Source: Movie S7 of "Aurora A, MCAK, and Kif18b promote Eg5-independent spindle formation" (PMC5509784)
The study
The authors study how human cells build a bipolar mitotic spindle when the motor protein Eg5 is inhibited, using a genome-wide siRNA screen, drugs and live imaging. One part concerns the kinesin Kif15 and a site in it, serine 1169, that the kinase Aurora A can phosphorylate in vitro.

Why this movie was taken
It belongs to a set of three (S5-S7) comparing GFP-tagged mouse Kif15 in its wild-type form, a non-phosphorylatable form (S1169A) and a phosphomimetic form (S1169D), expressed in U2OS cells. The label in the frames says this one is GFP-Kif15 S1169D. Single greyscale panel; the signal is taken to be the GFP-Kif15 fluorescence, with no separate DNA or tubulin marker mentioned. The printed clock runs from 0 to 120 min over 31 frames, about 4 min apart. The methods describe widefield deconvolution microscopy with z-stacks at 2.5 µm steps. No scale bar is visible. Whether any drug or siRNA was added to this cell is not stated.

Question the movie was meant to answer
Where in the cell is Kif15 S1169D found during mitosis, and how does its distribution change over time?

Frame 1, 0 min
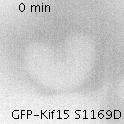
Kif15 is a plus-end-directed kinesin-12 that crosslinks spindle microtubules; whether it also slides them apart is debated, since purified human Kif15 showed no clear continuous sliding (PMC3965211). Normally the tetrameric kinesin Eg5 drives the two centrosomes apart, and Kif15 mainly helps keep the bipolar spindle open; in other work, cells with extra Kif15 can build bipolar spindles even when Eg5 is inhibited (PMC5405935). Kif15 engages the spindle largely through parallel microtubule bundles such as kinetochore fibres, partly with help from TPX2, which also activates Aurora A. Here aspartate at position 1169 mimics constant phosphorylation at a site Aurora A can modify, so the movie tests whether a permanent negative charge there changes where and when the motor binds.

The cell has not yet entered the open phase of mitosis: its nuclear envelope still appears intact and keeps the motor out. Reading the greyscale as inverted, with darker meaning more GFP, Kif15 S1169D is diffuse in the cytoplasm and sparse in the large, pale nucleus, whose edge is still distinct. The nucleus is deeply indented on one side, and motor-containing cytoplasm fills the cleft; centrosomes often sit in such a pocket, but no marker shows them here. No spindle, aster or filament carries concentrated motor. The cell is therefore in interphase or prophase, which cannot be separated without a DNA marker.

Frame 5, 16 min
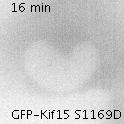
The nucleus stays closed for these 16 minutes, and Kif15 S1169D stays outside it, so the cell has not yet reached nuclear envelope breakdown. The nucleus is still a pale, motor-poor compartment with its cleft. If the envelope had opened, cytoplasmic motor should have flooded in and blurred that boundary within a frame or two. The lobes beside the cleft shift slightly, as a nucleus pushed and pulled by the cytoskeleton would, but it neither shrinks nor opens.

The motor remains diffuse, with no aster or filaments standing out. A constant negative charge at 1169 is therefore not enough to gather it visibly on interphase or prophase microtubules, though weak binding could be lost in the cytoplasmic haze. The thin band of cytoplasm on the side opposite the cleft becomes fainter, and the nearby cell margin seems to draw in; this could be early rounding or ordinary edge movement.

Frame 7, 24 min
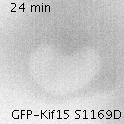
The nuclear envelope is still closed at 24 min and Kif15 S1169D is still kept out, so the cell remains in interphase or prophase. The nucleus is nevertheless changing shape: its two lobes recede toward the floor of the cleft, which becomes shallower and broader, and the whole nucleus shifts slightly away from the cleft side. Cytoskeletal forces on the envelope have probably rebalanced, perhaps as microtubules and motors around the centrosomes reorganise before division; a small nuclear rotation could look the same.

The motor is densest in the cytoplasm filling the cleft, but it forms no distinct focus or fibres. That may simply reflect thicker cytoplasm there, so it is not evidence of binding to centrosomal microtubules.

The cytoplasmic rim opposite the cleft is again visible around the nucleus, so the inward movement of the margin noted at 16 min was not sustained and is weaker evidence for early rounding.

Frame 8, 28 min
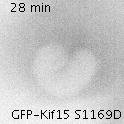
The nucleus folds more deeply while its envelope still holds Kif15 S1169D out. The cleft that had broadened by 24 min is now a narrow wedge of motor-containing cytoplasm between two rounded lobes, and a faint groove continues obliquely from its tip across the nucleus. The nucleus also looks somewhat narrower, with cytoplasm closing in on its flanks. The shallowing described at 24 min was therefore temporary, and shows a nucleus being reshaped back and forth rather than steadily smoothing out.

In other cells, dynein on the prophase envelope pulls along centrosomal microtubules and folds the membrane inward near the centrosomes before it tears. That could be happening here, but nuclear rotation or a shift in focus could also make the fold look deeper.

The motor in the wedge is slightly denser but forms no clear aster or fibre, so cytoplasm filling the fold explains it as well as microtubule binding. Nuclear envelope breakdown has not visibly occurred.

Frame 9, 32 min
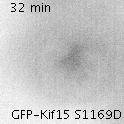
The nuclear envelope has broken down between 28 and 32 min, and Kif15 S1169D now gathers on what is probably the forming spindle, so the cell has entered prometaphase. Both pale lobes and their boundary are gone, and motor fills the former nuclear space. Mixing alone would only even out the signal, yet an irregular patch denser than the surrounding cytoplasm reaches from the old cleft into the former nucleus, so the motor is most likely binding microtubules there. A focus shift could blur the nuclear edge but would not easily create this enrichment.

The cell is probably rounding up at the same time: the thin cytoplasm at its left margin pales abruptly while the cytoplasm on the opposite side does not, as expected if that edge withdraws from the substrate.

The deep fold at 28 min now fits late prophase, with centrosomes probably in the cleft. Breakdown also frees nuclear TPX2, known to help recruit Kif15, which may explain why binding appears only now; endogenous Kif15 likewise joins spindle microtubules only after breakdown (PMC5405935). The charge at 1169 therefore does not prevent this early accumulation. The patch has no clear poles or fibres, so spindle bipolarity cannot be judged.

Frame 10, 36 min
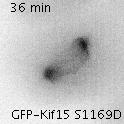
The cell now has a bipolar prometaphase spindle, and Kif15 S1169D is strongly concentrated around its two poles. The diffuse patch of 32 min has been replaced by two dense foci, each fading inward into a weaker, bowed band that joins them, presumably microtubules spanning the former nuclear region. The surrounding cytoplasm is paler, as expected if soluble motor is being recruited to the spindle, although a focus change could contribute.

A plus-end-directed motor would not be expected to gather at minus-end-rich poles by walking alone. TPX2, which is enriched near poles in other work, probably recruits or holds it there; dense polar microtubules and poleward transport could also contribute. The phosphomimetic charge clearly permits spindle binding.

The poles may have separated during these 4 min, or earlier while they carried too little motor to be seen, so this does not show that Kif15 drove them apart. The bowed band suggests an immature spindle, perhaps bent around chromosomes.

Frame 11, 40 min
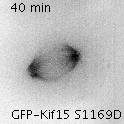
The spindle matures from a bent prometaphase structure into a broad, nearly symmetric spindle, while Kif15 S1169D remains concentrated in its polar regions. The bowed band of 36 min is replaced by two crescent-shaped caps whose arms curve inward along the spindle's edges, outlining a lens with a weaker centre. Microtubules have probably bundled and spread around the chromosomes, with Kif15 binding the pole-proximal parts of kinetochore fibres and perhaps other parallel bundles. The fine parallel striping inside the spindle may be image compression, so it cannot be counted as fibres.

The poles stay about equally far apart while the spindle axis swings by roughly 20-25 degrees and shifts within the cell. Cortical dynein pulling on astral microtubules commonly turns spindles this way, although whole-cell movement is possible. Little net separation here means outward and inward forces are roughly balanced. The weak middle fits a chromosome-filled equator, but alignment cannot be judged without a DNA marker.

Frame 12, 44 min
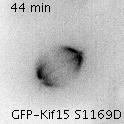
The spindle is still in prometaphase or metaphase, and its microtubules are probably becoming more tightly bundled near the poles. Each motor-rich cap resolves into two arms that diverge from a pole along the spindle's flanks. The arms are sharpest at one pole, where one is a thin, dense bar, while the opposite cap is partly split into two segments. Kif15 S1169D is therefore probably coating the pole-proximal parts of the outer kinetochore-fibre bundles, though sharper focus could exaggerate this. The stripes across the interior have gone, supporting the earlier suspicion that they were artefact.

The spindle also looks slightly shorter and rounder, and its axis swings back by roughly 10 degrees, against the direction of the previous turn. Such rocking fits cortical pulling forces on the two poles that have not yet settled, rather than a steady rotation toward one orientation, although movement of the whole cell could add to it. Inward forces may briefly exceed outward sliding, but tilting out of the focal plane would shorten the spindle too. The equator remains motor-poor and the poles do not move apart, so nothing indicates anaphase. Persistent phosphomimetic charge thus remains compatible with stable bipolarity and pole-biased binding.

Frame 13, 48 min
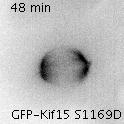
The bipolar spindle turns as a unit while keeping its length: its axis swings by roughly 20-25 degrees, but the two Kif15 S1169D-rich caps stay about equally far apart. Outward sliding and inward forces therefore appear balanced, and the slight shortening at 44 min has not continued. Dynein pulling on astral microtubules at the cortex is the likely cause of the turn, although movement of the whole cell could contribute.

The motor stays pole-biased through the rotation, so it is probably held on spindle microtubules that move together. The cap that was split at 44 min is now one continuous crescent, while the opposite cap keeps two arms meeting at a pointed apex, probably close to the centrosome. Kinetochore-fibre bundles may have realigned, or rotation may have brought different bundles into focus.

The equator remains motor-poor and the poles are not separating, so nothing suggests anaphase about 16-20 min after envelope breakdown.

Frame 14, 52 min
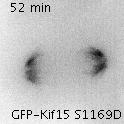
The cell has most likely entered anaphase between 48 and 52 min, about 20-24 min after envelope breakdown: the poles, steady for the previous 12 min, are now roughly 1.7 times farther apart. Both motor-rich caps move outward along an almost unchanged axis, so the spindle elongates rather than turns. Straightening of a tilted spindle could add apparent length, but hardly this much with both poles visible before. Separase has presumably cut cohesin, though chromatid separation cannot be seen without a DNA marker. In other cells, midzone sliding and cortical dynein drive such elongation.

Kif15 S1169D travels with the poles. Each cap still opens inward as two arms, probably pole-proximal kinetochore fibres, but the signal is somewhat weaker, perhaps from partial release, microtubule loss or focus. No band appears between the caps, so the motor shows no detectable gathering on midzone microtubules, and nothing here indicates that it drives the elongation. The permanent charge does not prevent a timely transition or abolish polar binding.

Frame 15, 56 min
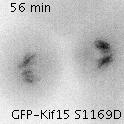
The cell is in late anaphase or telophase and has probably begun cytokinesis. A paler band now crosses between the two motor-rich regions, where the cytoplasm was nearly uniform at 52 min. An actomyosin furrow, positioned by midzone signals such as centralspindlin and RhoA, would thin the cell there and divide the soluble Kif15 S1169D between the daughters, although the membrane itself is not resolved. The poles move only about 15% farther apart, so the fast phase of elongation has largely ended.

Each polar cap breaks into two clusters flanking a weaker gap. Remaining kinetochore-fibre bundles, seen in section around the chromosome mass, could produce this as the spindle shortens and disassembles. The left pair is fainter, through motor release or focus. A diffuse haze lies inward of each cap, but no sharp midzone bundles appear, so the motor still shows no clear transfer to the central spindle. Constant charge at 1169 therefore does not prevent Kif15 from persisting near the poles this late.

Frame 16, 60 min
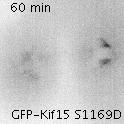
Kif15 S1169D is coming off the polar microtubules as the cell passes through telophase, and the spindle is probably being dismantled. Both motor-rich regions shrink within 4 min. The right daughter keeps two small, dense remnants, while the left keeps only faint patches, so release is uneven or the left pole lies further out of focus. The surrounding cytoplasm does not fade comparably, so bleaching alone is unlikely.

In other cells, falling Cdk1 activity and APC/C-driven loss of TPX2 and Aurora A accompany spindle disassembly, which could remove both Kif15's tracks and its anchor. Because aspartate cannot be dephosphorylated, losing the charge at 1169 is evidently not required for this release.

The pale gap between the right-hand remnants widens, perhaps because decondensing chromosomes or a re-forming nucleus exclude motor there. The two polar regions stay about equally far apart, so elongation has stopped. The pale band between the daughters persists, consistent with cytokinesis, but no motor-rich midzone appears.

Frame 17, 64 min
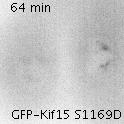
Kif15 S1169D keeps leaving the polar regions, and the last spindle bundles it marked have almost gone. In the left daughter the faint patches of 60 min have melted into the cytoplasm. In the right daughter, one remnant shrinks to a small, weaker focus and the other thins to a short, broken line, as expected if the remaining microtubule bundles are shortening or losing motor piecemeal. Both daughters now show the same loss, so release is general and the left is simply further along, although a difference in focus could exaggerate the lag. The cytoplasm keeps its diffuse signal, so the motor is probably dispersing rather than being wholly destroyed.

A motor-poor area remains between and inward of the right-hand remnants, with denser cytoplasm on its midzone side. It is probably the chromosome mass or a re-forming nucleus, but it has no clear rim, so envelope closure cannot be claimed. The pale band between the daughters persists, still without a motor-rich midzone.

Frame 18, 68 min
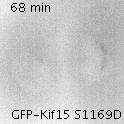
Kif15 S1169D has now almost completely left the spindle remnants, about 36 to 40 min after envelope breakdown. In the right daughter, the dense focus of 64 min fades to a faint streak, and with the weaker lower remnant it forms a thin, broken arc. The last polar microtubule bundles are probably depolymerising or shedding motor. A focus change could contribute, but the steady decline since 56 min makes it unlikely to be the whole cause.

The arc lies along the pole-facing side of the motor-poor area, which now looks somewhat broader and more continuous. That fits a chromosome mass decondensing inside a re-forming nucleus, with residual bundles or cytoplasm lying against its surface, but its other edges are too vague to show a sealed envelope.

Each daughter has slightly denser motor on the side facing its sister. This is probably cytoplasm between nucleus and division plane; no fibres identify it as midzone binding. The pale band persists between the daughters, so abscission cannot be judged.

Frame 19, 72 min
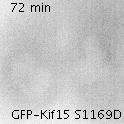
Kif15 S1169D has now lost its last distinct spindle pattern, about 40 to 44 min after envelope breakdown. The thin broken arc of 68 min is replaced in the right daughter by a soft, diffuse patch slightly farther toward the old pole. The remaining bundles have probably depolymerised or shed their motor, leaving denser cytoplasm, perhaps around the centrosome. Defocus could also blur a thin remnant, but this continues the decline seen since 56 min.

The right daughter's motor-poor area persists beside that patch, and a broad pale area is now discernible low in the left daughter. Both could be re-forming nuclei that exclude the motor, as the nucleus did before division, but neither has a clear rim, and thinner cytoplasm could look similar.

The pale band between the daughters becomes less distinct midway along its length, perhaps as they flatten and respread against each other. This is too faint to indicate furrow regression, and no motor-rich midzone or midbody appears.

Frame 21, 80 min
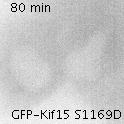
Both daughters have now very probably rebuilt their nuclei, and Kif15 S1169D is shut out of them again, about 48 to 52 min after envelope breakdown. The vague pale areas of 72 min enlarge steadily into two broad, rounded nuclei with clearer edges, so thinner cytoplasm is now a less likely explanation. Resealed envelopes and nuclear import probably swell the nuclei as chromatin decondenses, while this large motor stays outside.

The last patch near the right daughter's old pole disperses, leaving diffuse cytoplasmic motor without fibres or asters. The mutant has thus returned to its premitotic pattern, so a permanent charge at 1169 does not hold it on interphase microtubules at a visible level.

Motor-containing cytoplasm now fills most of the space between the nuclei. The pale band survives as a wedge at one end, while its remnant at the other end is still distinct at 76 min and only a faint trace at 80 min. The daughters are probably respreading against each other, narrowing the gap from the middle outward; without a membrane marker, partial furrow regression cannot be excluded. No motor-rich midbody appears.

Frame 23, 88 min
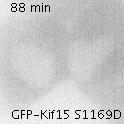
Both daughter nuclei keep growing and changing shape while still excluding Kif15 S1169D, about 56 to 60 min after envelope breakdown, so the cells are very probably in early G1. The left nucleus broadens steadily toward its sister, narrowing the motor-containing cytoplasm between them to a strip. Nuclear import and chromatin decondensation probably drive the swelling, with flattening of the respreading cell adding to the projected area. The right nucleus becomes less elongated along its oblique axis, perhaps through rotation or cytoskeletal pulling, and denser cytoplasm lies on its outer side, without fibres or a clear focus.

The strip probably contains the adjoining cytoplasm of both daughters, and nothing in it identifies a midbody or bundled microtubules. The pale wedge persists at one end of it and is slightly broader. At the other end, a narrow pale seam, barely detectable at 84 min, now parts two denser lobes of cytoplasm. Gaps at both ends of the old division plane argue against progressive furrow regression, but no membrane is resolved between the nuclei, so complete separation remains unproven. The constant charge at 1169 still does not bring the motor visibly onto interphase microtubules.

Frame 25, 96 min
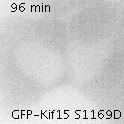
The daughters remain in early G1, and their nuclei move closer together while still excluding Kif15 S1169D, about 64 to 68 min after envelope breakdown. The left nucleus shifts steadily toward its sister: its inner edge advances while motor-containing cytoplasm widens along its outer and lower flank. This looks more like displacement or rotation than the continued swelling described at 88 min. Cytoskeletal forces on the nucleus, or movement of the respreading cell, could cause it. The strip between the nuclei becomes thinner and fainter, as expected if they squeeze or overlie the cytoplasm there.

The pale wedge retreats slightly from the nuclei and its tip becomes rounder, with motor-containing cytoplasm bordering it. The narrow pale seam at the opposite end of the old division plane persists through 92 and 96 min, still dividing the cytoplasm above the nuclei into two lobes. Spreading margins in renewed contact would explain both; partial furrow regression would fit the retreating wedge but less easily the lasting seam.

The motor stays diffuse, without fibres, foci or a midbody, so the constant charge still produces no visible interphase microtubule binding.

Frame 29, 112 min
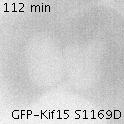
The two daughter nuclei have come to lie side by side in early G1, about 80 to 84 min after envelope breakdown, and both still exclude Kif15 S1169D. The left nucleus keeps moving toward its sister and becomes more upright. The right nucleus's outer upper end draws inward, so motor-containing cytoplasm widens on both outer flanks. Mutual approach fits cytoskeletal repositioning better than swelling, perhaps by microtubules and dynein or actin as the cells respread.

The cytoplasmic strip between them fades gradually and survives mainly as a notch above and a faint trace below. Separate daughters pressed together or overlapping could look like this, but so could two nuclei gathering in one cell after furrow regression. The pale wedge persists and recedes only slightly. The seam opposite it stays visible through 100 to 108 min but is almost lost at 112 min. Together they modestly favour two abutting daughters, though a fold or thin cytoplasm could mimic the seam, and completed cytokinesis remains unproven.

The motor stays diffuse, without fibres, foci or a midbody, so its interphase pattern is unchanged; lower contrast now makes weak binding harder to exclude.

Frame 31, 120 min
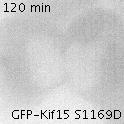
The daughters remain in early G1, about 88 to 92 min after envelope breakdown, with their nuclei still side by side and excluding Kif15 S1169D, so their mutual approach has largely stopped. The pale seam above the nuclei, nearly lost at 112 min, is distinct again at 116 and 120 min and now runs obliquely toward the notch between them. It lies in line with the gap that has reappeared between the daughters since 88 min, so it is a recurring feature rather than a new one. Below it, the weak strip of cytoplasm between the nuclei is unchanged. With the pale wedge still present opposite, this favours two separate, abutting daughters over the furrow regression considered at 112 min. A fold or thin cytoplasm could look similar, however, and no membrane is resolved.

The motor stays diffuse, without fibres or foci. Across the movie, the phosphomimetic motor binds visibly only after envelope breakdown, concentrates near the poles and leaves during telophase. Constant charge at 1169 therefore does not override cell-cycle control of its localisation, although only comparison with wild-type and S1169A can show whether it changes the amount or timing of binding.

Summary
Kif15 is a plus-end-directed motor that crosslinks spindle microtubules, and here its binding follows the cell cycle. From 0 to 28 min, Kif15 S1169D is diffuse in the cytoplasm and excluded from a closed, folding nucleus. The envelope breaks down between 28 and 32 min, the cell probably rounds up, and motor gathers in an irregular patch, probably on early spindle microtubules. By 36 min a bipolar spindle carries dense motor at both poles, with a weaker bowed band between them. From 40 to 48 min the motor forms caps with arms, probably pole-proximal kinetochore fibres, while the spindle rocks back and forth at nearly constant length. Anaphase most likely begins between 48 and 52 min, when the poles move apart sharply. Motor stays near them at 56 min, then leaves as the spindle is probably dismantled, and no distinct pattern remains by 72 min. By 80 min both daughters have very probably rebuilt nuclei that exclude the motor. These nuclei come to lie side by side by 112 min, and the motor stays diffuse to 120 min.

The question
Answered for this cell: Kif15 S1169D is cytoplasmic before mitosis (0-28 min), on the forming spindle after envelope breakdown (32 min), concentrated near the poles through anaphase (36-56 min), lost through telophase (60-72 min) and cytoplasmic again (80-120 min). No midzone enrichment is visible. The wild-type cell in S5 and the S1169A cell in S6 follow the same sequence: excluded from the nucleus, pole-biased on the spindle, then released after anaphase. Poles separate about 20-24 min after breakdown in all three, within the 4 min sampling. The charge at 1169 is therefore neither required for spindle binding nor sufficient to change its timing visibly. Amounts of binding cannot be compared, because the display scaling is unknown and the densest spindle signal saturates in wild-type. Binding to specific fibres is inferred, since tubulin and DNA are unmarked. One cell per form, of unstated treatment, cannot exclude a modest effect or show whether S1169D works when Eg5 is inhibited.

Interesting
1. This plus-end motor stays pole-biased and does not visibly transfer to the midzone in anaphase. Wild-type in S5 does the same, so the mutation is not the cause. Other work describes human Kif15 as spread along kinetochore fibres, and TPX2 slows its stepping in vitro (PMC3965211), so TPX2 could hold it near the poles; expression level, dense polar microtubules or poleward flux could also contribute. The pattern is clear but the cause is a guess. Image it with tubulin and TPX2, use TPX2 mutants that cannot bind Kif15, and measure turnover by FRAP.

2. The two poles lose motor unevenly: at 56-64 min one keeps denser, longer-lasting remnants. The two daughters in S5 fade more evenly. Centrosome age or unequal bundle stability could cause this, but I have low confidence because focus may differ. Quantify full z-stacks in many cells with a mother-centriole marker.

3. The daughter nuclei move together after division, their centres closing by about a third between 80 and 120 min. Separate cells respreading, or one binucleate cell after furrow regression, would both fit. A pale seam in line with the old division plane, seen in most frames from 88 min, together with the pale wedge opposite, favours separation; daughters in S5 and S6 also respread into contact. The approach is fairly certain, completed cytokinesis is not. Add membrane and midbody markers, follow cells longer, and compare binucleation across the three Kif15 forms.

